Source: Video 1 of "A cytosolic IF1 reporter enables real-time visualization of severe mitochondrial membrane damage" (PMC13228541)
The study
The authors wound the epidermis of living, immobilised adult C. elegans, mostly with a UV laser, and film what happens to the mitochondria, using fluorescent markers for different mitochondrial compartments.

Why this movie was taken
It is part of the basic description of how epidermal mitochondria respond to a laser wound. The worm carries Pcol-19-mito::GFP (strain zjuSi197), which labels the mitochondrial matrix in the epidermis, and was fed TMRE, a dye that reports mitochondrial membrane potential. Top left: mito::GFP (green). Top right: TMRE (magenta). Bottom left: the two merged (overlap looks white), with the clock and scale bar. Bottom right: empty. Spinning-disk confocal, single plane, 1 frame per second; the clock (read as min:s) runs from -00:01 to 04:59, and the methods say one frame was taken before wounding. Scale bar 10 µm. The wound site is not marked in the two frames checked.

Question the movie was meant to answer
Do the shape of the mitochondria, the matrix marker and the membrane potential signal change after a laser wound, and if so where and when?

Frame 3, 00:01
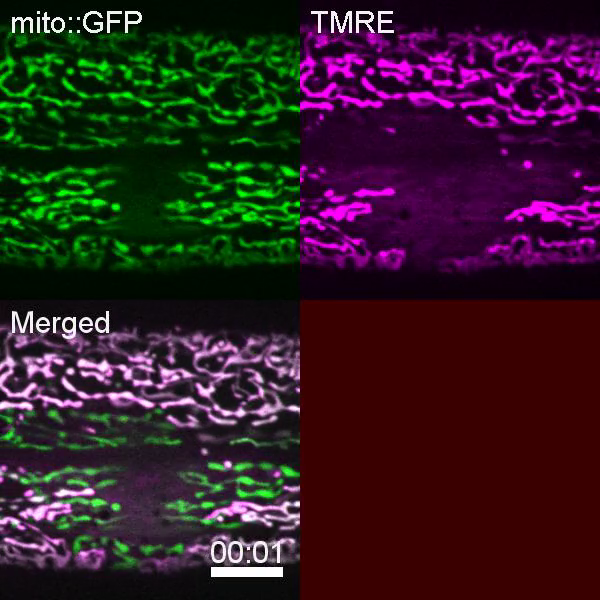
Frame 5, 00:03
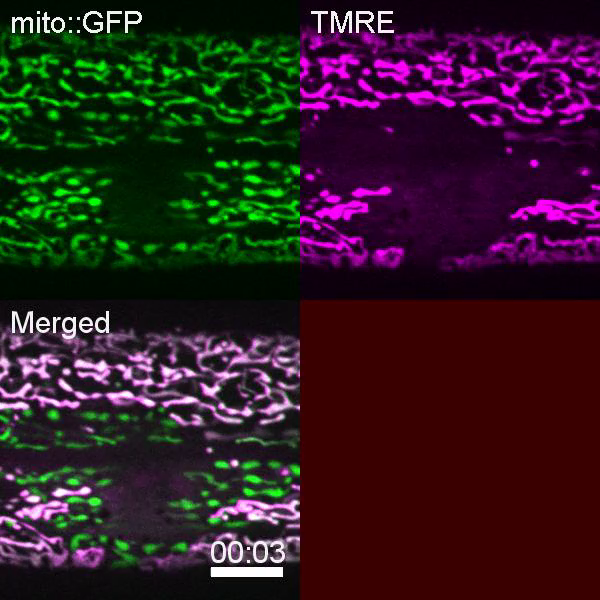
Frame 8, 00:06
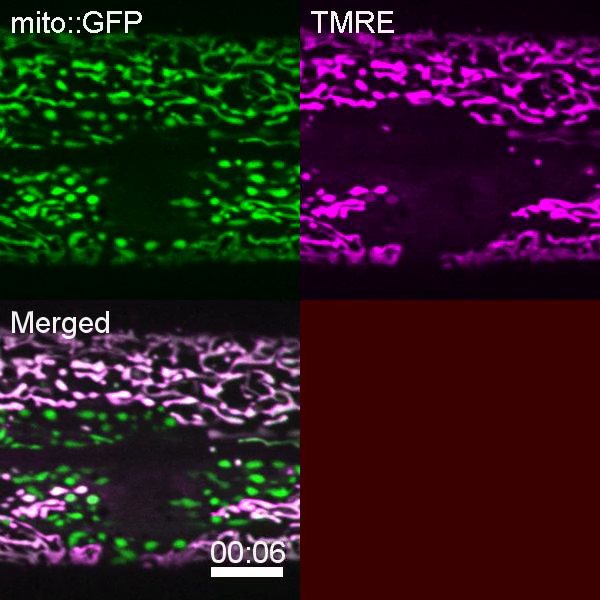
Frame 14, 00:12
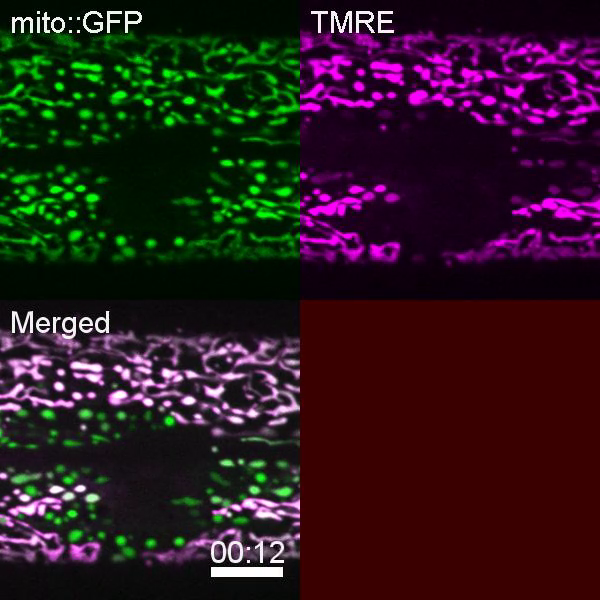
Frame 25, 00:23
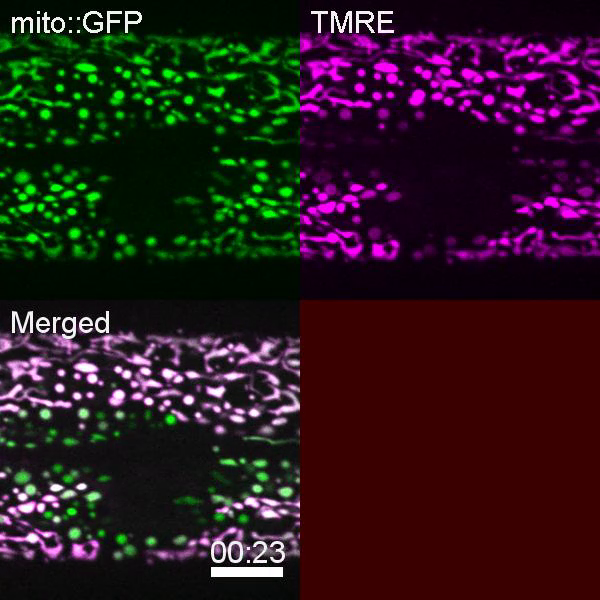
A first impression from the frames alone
A mitochondrion loses matrix GFP over about 90 s, then regains strong membrane potential and keeps it. Seen: this bead has GFP but no TMRE a few seconds after wounding, its GFP fades slowly, TMRE rises from about 02:00, and it stays TMRE-rich and GFP-poor to the end. A neighbour that was already GFP-faint gains TMRE almost together with it. Focal drift should dim both markers, and direct laser bleaching should be immediate. Inference: an inner membrane that leaked a protein-sized marker may have resealed and repolarised. That would be an unusual recovery and would mean that loss of a matrix marker does not equal a dead mitochondrion.

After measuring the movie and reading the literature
One leaky mitochondrion regains its membrane potential
Next to a laser wound in the skin of one worm, one mitochondrion lost most of a fluorescent protein from its interior while its membrane potential was undetectable, then two minutes after the wound regained a strong potential and kept it, which may mean that a hole in its inner membrane had closed.

The observation is real, but it is one bead of 56 in one worm, and its cause is untested. Whether GFP escaped, by which route, and whether the membrane closed cannot be decided from a single plane with one matrix marker.

After a laser wound, epidermal mitochondria near the damaged zone lose TMRE and round up. Of 56 tracked beads that were GFP-positive and TMRE-negative just after wounding, 35 later exceeded 100 TMRE units, most without deep GFP loss. That is transient depolarisation, which the paper reports with another reporter. Four beads fell below 45% of their GFP: two never regained TMRE, one regained TMRE before losing GFP, and one is the bead in question.

That bead's GFP decays with a time constant of about 41 s while TMRE stays near background. At frame 121 TMRE starts to climb, reaches half in about 8 s and stays near 207 units; GFP returns to only a third of its start. During its main GFP loss, 107 polarised beads and nearby beads did not lose comparable GFP, so bleaching and common defocus are unlikely. The GFP and TMRE centres agree within about half a pixel at frames 119-124.

Several measurements go against simple resealing. At frames 122-124 the GFP image briefly widens and its fitted integrated signal rises before TMRE is strong; the first weak TMRE lies slightly to the left; and the GFP fall has a sharp drop between frames 50 and 60. These fit fusion or axial exchange. GFP also levelled off about 30 s before TMRE returned. Bead 241 lost and regained GFP while keeping TMRE, so dimming is not always escape. In Video 7, recovered mitochondria still excluded a cytosolic protein.

A second bead about 7 um away steps within about two seconds, but it already held partial TMRE and lost little GFP. It is not a second case of leak and recovery.

Breach and reseal remains the single best reading, at about 45%; fusion, in-place dimming and axial exchange share most of the rest. The bead is printed in Fig. 1A as a magenta spot at 180 and 300 s, without comment; the authors call the matrix loss irreversible. The nearest other work that I opened concerns a transient leak to small ions in apoptosis, not protein loss. Ten title-and-abstract searches are a limited basis for novelty. A z-stack with an inner-membrane marker, a pH-insensitive matrix protein and TMRE would decide it.

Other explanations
1. Fusion or reconnection with a polarised neighbour (about 19%). For: GFP and TMRE rise together; brief GFP broadening at f122-124 and early TMRE slightly to the left; B steps at the same time. Against: no approaching bead is seen in the kymograph, and it does not explain the earlier GFP loss.
2. GFP dimmed inside an intact mitochondrion (acidification, unfolding, swelling), then ordinary reversible depolarisation (about 16%). For: GFP gains 14 units with TMRE, whereas B gains 103 TMRE with no GFP change, so bleed-through is unlikely. Bead 241 drops from 206 to 47 GFP with TMRE at 65-88 and later returns to 160 GFP, so GFP dimming need not be escape. Against: A regains only a third of its GFP at full TMRE.
3. Axial movement, or another mitochondrion rising into the same spot (about 17%). For: single plane; neighbours 120, 125 and 140 lose both channels as this row drifts; the broadening at f122. Against: A's main GFP loss precedes most of that drift; centres agree within about 0.5 px at f119-124; both channels are stable afterwards; GFP-poor, TMRE-bright objects are rare.
4. Bleaching by the wounding laser or by imaging (about 3%). Against: gradual decay after the pulse; controls do not fade.

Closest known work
Nearest paper opened: PMC13228541 (source). Same: this movie; transient TMRE loss with recovery; separately, matrix loss as severe damage. Left as new: one mitochondrion that shows deep matrix-marker loss and later strong TMRE.
- PMC6120664 (passages opened): inner-membrane permeabilisation in apoptosis; reasons that an early rise in small-ion permeability must be transient because potential can be maintained. Same: reversible inner-membrane leak. Different: ions, not a protein; apoptosis.
- PMC3981180 (passages opened): potential changes spread between contiguous mitochondria without matrix protein exchange. Relevant to A and B stepping together; different context.
- PMC4244163 (not opened, abstract opening only): light-induced reversible pore openings; pores pass molecules under 1500 or under 300 Da, the latter considered reversible. Too small for GFP.
- PMC7044169 (not opened, abstract opening only): wound-induced reversible mitochondrial fragmentation in C. elegans epidermis.

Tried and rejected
- Bead swap in the plane: sub-pixel fits and kymograph show no large jump; brief broadening and early TMRE offset remain unexplained.
- Repeated frames: none. Misaligned and dimmed channels occur only from f293, after the event.
- Whole-field step at f121: only A and B jump strongly; the next largest rise is 44, at the image edge.
- Step search: few late steps; the many hits at f13 are a search-edge effect and were ignored.
- TMRE bleed-through: not supported by B.
- Beads 185, 178, 219: partial GFP loss then TMRE rise, but GFP later rises too, so focus or rounding cannot be excluded. Not counted.
- Bead 241: opposite order; kept as evidence against reading GFP loss as escape.
- Correction to my first draft: it said there was no size change; a check shows brief GFP broadening at the switch.
- Could not be run: z-position, second matrix marker, pH control, other worms.

